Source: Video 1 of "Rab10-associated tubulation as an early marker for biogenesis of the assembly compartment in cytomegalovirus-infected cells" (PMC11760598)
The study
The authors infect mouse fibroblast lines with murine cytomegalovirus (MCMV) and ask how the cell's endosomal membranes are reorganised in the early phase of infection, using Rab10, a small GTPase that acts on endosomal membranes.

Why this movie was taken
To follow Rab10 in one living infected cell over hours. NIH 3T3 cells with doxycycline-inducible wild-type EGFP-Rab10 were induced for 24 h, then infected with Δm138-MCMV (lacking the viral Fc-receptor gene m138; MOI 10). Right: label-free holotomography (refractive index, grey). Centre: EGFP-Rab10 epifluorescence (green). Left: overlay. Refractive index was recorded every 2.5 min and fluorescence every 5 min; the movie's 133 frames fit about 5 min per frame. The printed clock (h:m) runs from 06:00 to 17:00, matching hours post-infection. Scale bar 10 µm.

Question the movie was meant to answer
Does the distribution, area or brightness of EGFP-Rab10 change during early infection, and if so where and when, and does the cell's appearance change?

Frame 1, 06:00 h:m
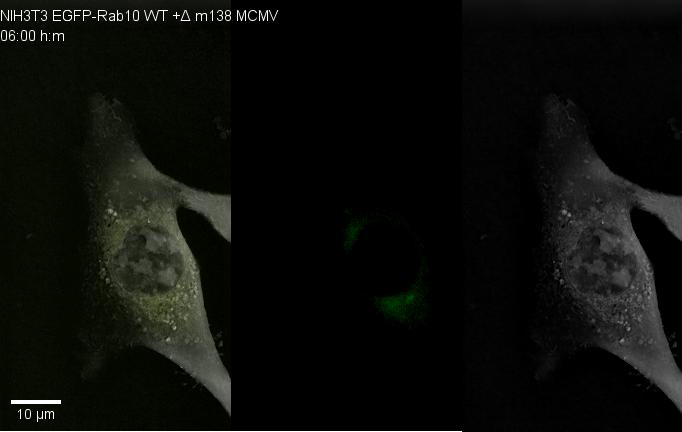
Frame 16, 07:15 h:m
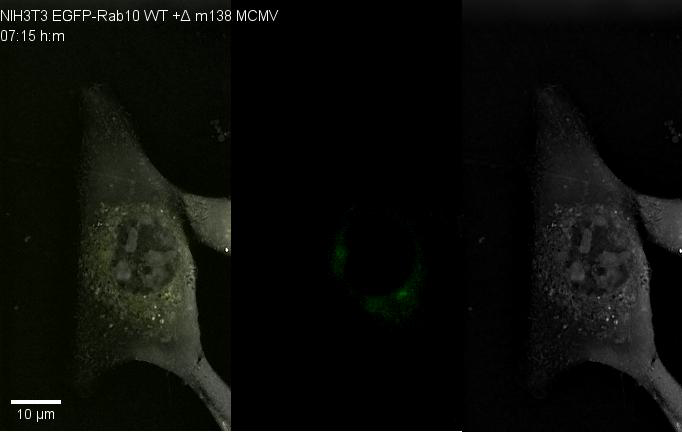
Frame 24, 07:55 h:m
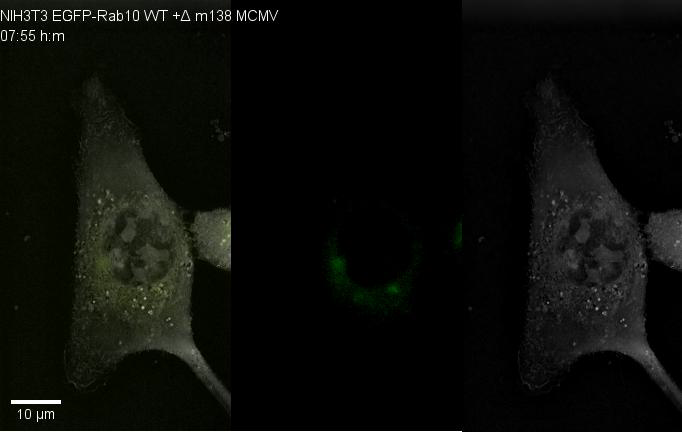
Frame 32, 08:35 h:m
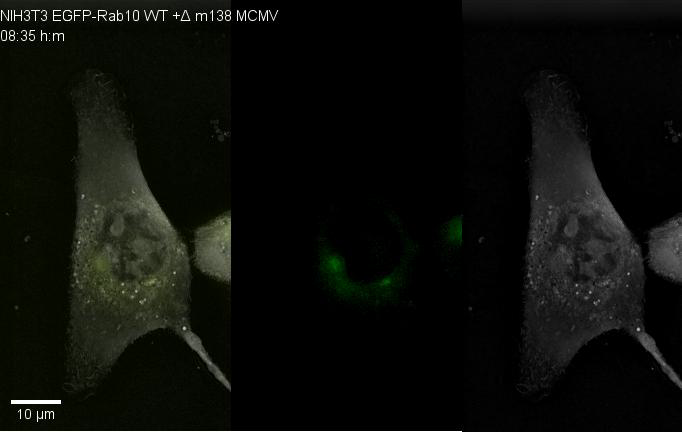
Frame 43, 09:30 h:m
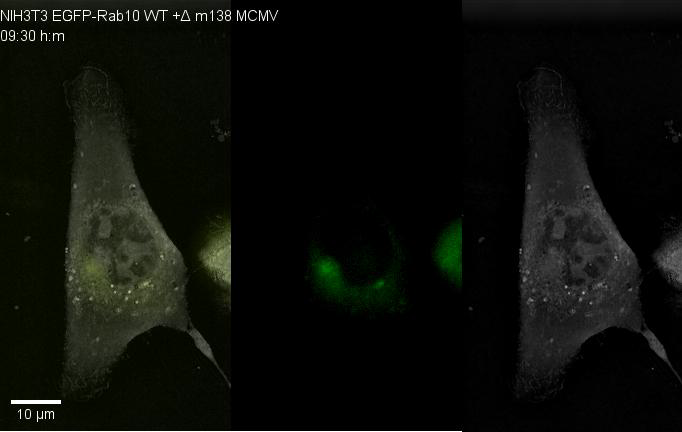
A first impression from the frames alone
The weaker starting Rab10 pool, not the dominant cap, becomes the main compartment. Seen: at 06:00 most Rab10 lies in the cap and only a small patch sits on the flank. The patch slides along the nuclear border, tightens, joins the cap through a bridge (about 07:35) and becomes the brightest pool by 08:30-08:35. The cap shrinks to a small persistent focus. A uniform rise in EGFP-Rab10 would not reverse the ranking of the two pools. Inference: one site, perhaps the centrosome, gains an advantage, so the compartment is chosen among existing membranes instead of growing from the largest one. Alternatives are the centrosome moving to that flank, or the cap leaving focus.

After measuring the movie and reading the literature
Fainter of two Rab10 patches becomes brightest
In one cytomegalovirus-infected mouse cell, the fainter of two Rab10-coated membrane patches beside the nucleus tightened, joined the larger patch and became the brightest spot, but none of seven other infected cells in the paper's movies showed such a switch, and its cause is untested.

The limits come first. The switch is seen in one of eight infected cells, no movie has an uninfected control, and no centrosome is labelled. Cause and mechanism are untested.

Early in murine cytomegalovirus infection, membranes carrying Rab10 gather beside the nucleus into a hub that precedes the viral assembly compartment. In this cell the hub did not arise simply from the larger starting pool. At 06:00 most visible EGFP-Rab10 lay in a cap below the nucleus, with a bright focus; a fainter patch lay 17 µm from that focus on the free flank. The patch moved 9 µm relative to the nucleus while the cap spread towards it. They joined at about 07:20-07:40, and the patch became the brightest point at 07:45-07:55, earlier than the first reader said.

There are two phases. Until 07:30 total signal is flat, yet the flank:cap ratio rises from 0.28 to 0.64, and the patch becomes smaller and brighter at roughly the same content, though that content is noisy. Later total signal rises almost four-fold by 10:55. A uniform rise in EGFP-Rab10 therefore does not explain the early change. 

The claim needs trimming. The patch wins in peak brightness. By integrated signal it reaches 0.96 of the cap at frame 22; after that the pools form one crescent, and either part can look larger depending on where it is cut. The cap's focus is present throughout and later brightens. Joining of two pools describes the data better than one pool defeating another.

The nucleus turns about 100° clockwise in the first 50 minutes while the patch moves anticlockwise, so nuclear rotation, which the authors also report, does not carry it. Saturation, display floor and global focus do not explain the switch. A local depth change could still contribute to the early tightening.

The authors call the 8 hpi spot pericentriolar, next to a nuclear indentation. If so, the winning site is where recycling membranes normally gather, and the event may be ordinary repositioning. Separated centrosomes drawing together, known in uninfected cells, is a weaker alternative.

Seven other cells in three movies, followed for 22-45 frames, kept one leading pool, by a tracker that does find the switch here. Most had no strong second pool, so they hardly test the choice.

The nearest paper is the source itself, which shows the spot and its growth. In the passages and figures seen it does not describe two pools; its profiles in Fig. 1C miss the brighter cap at 6 hpi, and Fig. S3 and S4 share area curves. This is a real single-cell detail of a known process, of modest interest.

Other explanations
(a) The flank pool was partly out of focus at 06:00 and came into focus. For: smaller area with higher peak at similar content is what refocusing gives; single recorded view. Against: RI sharpness and cap-focus size are steady, and refocusing does not explain the bridge or later net growth. About 0.2 as main cause of the early part; not excluded.
(b) Ordinary repositioning of a centrosome/recycling compartment, unrelated to infection. For: the patch moves 9 µm relative to the nucleus; no mock movie. Against: nothing direct. About 0.35; compatible with the best explanation.
(c) Two separated centrosomes congressing, each with Rab10 membranes. For: foci almost opposite at 06:00; separation 17.4 to 10.9 µm by frame 25 and 8.4 µm by frame 133; congression is known (PMC7262599). Against: no marker, and the separation then stays at 10.6-11.8 µm for over four hours. About 0.12.
(d) Nuclear rotation carries the pool: rejected, opposite direction.
(e) Uniform rise in EGFP-Rab10: rejected for the early change, because the total is flat to frame 19 while the ratio rises from 0.28 to 0.64.

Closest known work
PMC11760598 (source, passages opened), nearest: same cell, pericentriolar spot at 8 hpi then expansion. Left as new: that in this one cell the spot began as the fainter of two pools, joined the larger, and rose in rank while total signal was still flat.
PMC8469281 (passages opened): fixed MCMV-infected cells; Rab10 diffuse at 4 hpi, pericentriolar in about 33% at 6 hpi and 72% at 14 hpi; individual pools not followed live.
PMC7516400 (passages opened): fixed-cell patterns at 6 hpi, none, small or expanded Rab10 aggregate; no joining pools in the passages read.
PMC11853475 (passages opened): review; recycling membranes normally gather round the centrosome; its list cites Procter 2018 (HCMV compartment as an MTOC controlling nuclear rotation), which I could not open.
PMC7262599 (passages opened): separated centrosomes congress along the nucleus in uninfected cells; similar motion, different structure.
PMC11265375 (search abstract only): dynein-dependent HSV-1 compartment in neuronal cells; different virus.

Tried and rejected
Rejected: nuclear rotation as carrier; uniform brightening for the early change; saturation, display floor, repeated frames and global defocus. Came out against the finding: no switch in seven other cells; lasting loss of the cap; and the moving-boundary test, which showed that integrated ranking after merging depends on the cut and withdrew my own earlier statement that the flank 'only reaches parity'. Searches for joining assembly-compartment pools or centrosome tracking in infected cells found no direct match. The first tracking picture failed to draw and was redone.

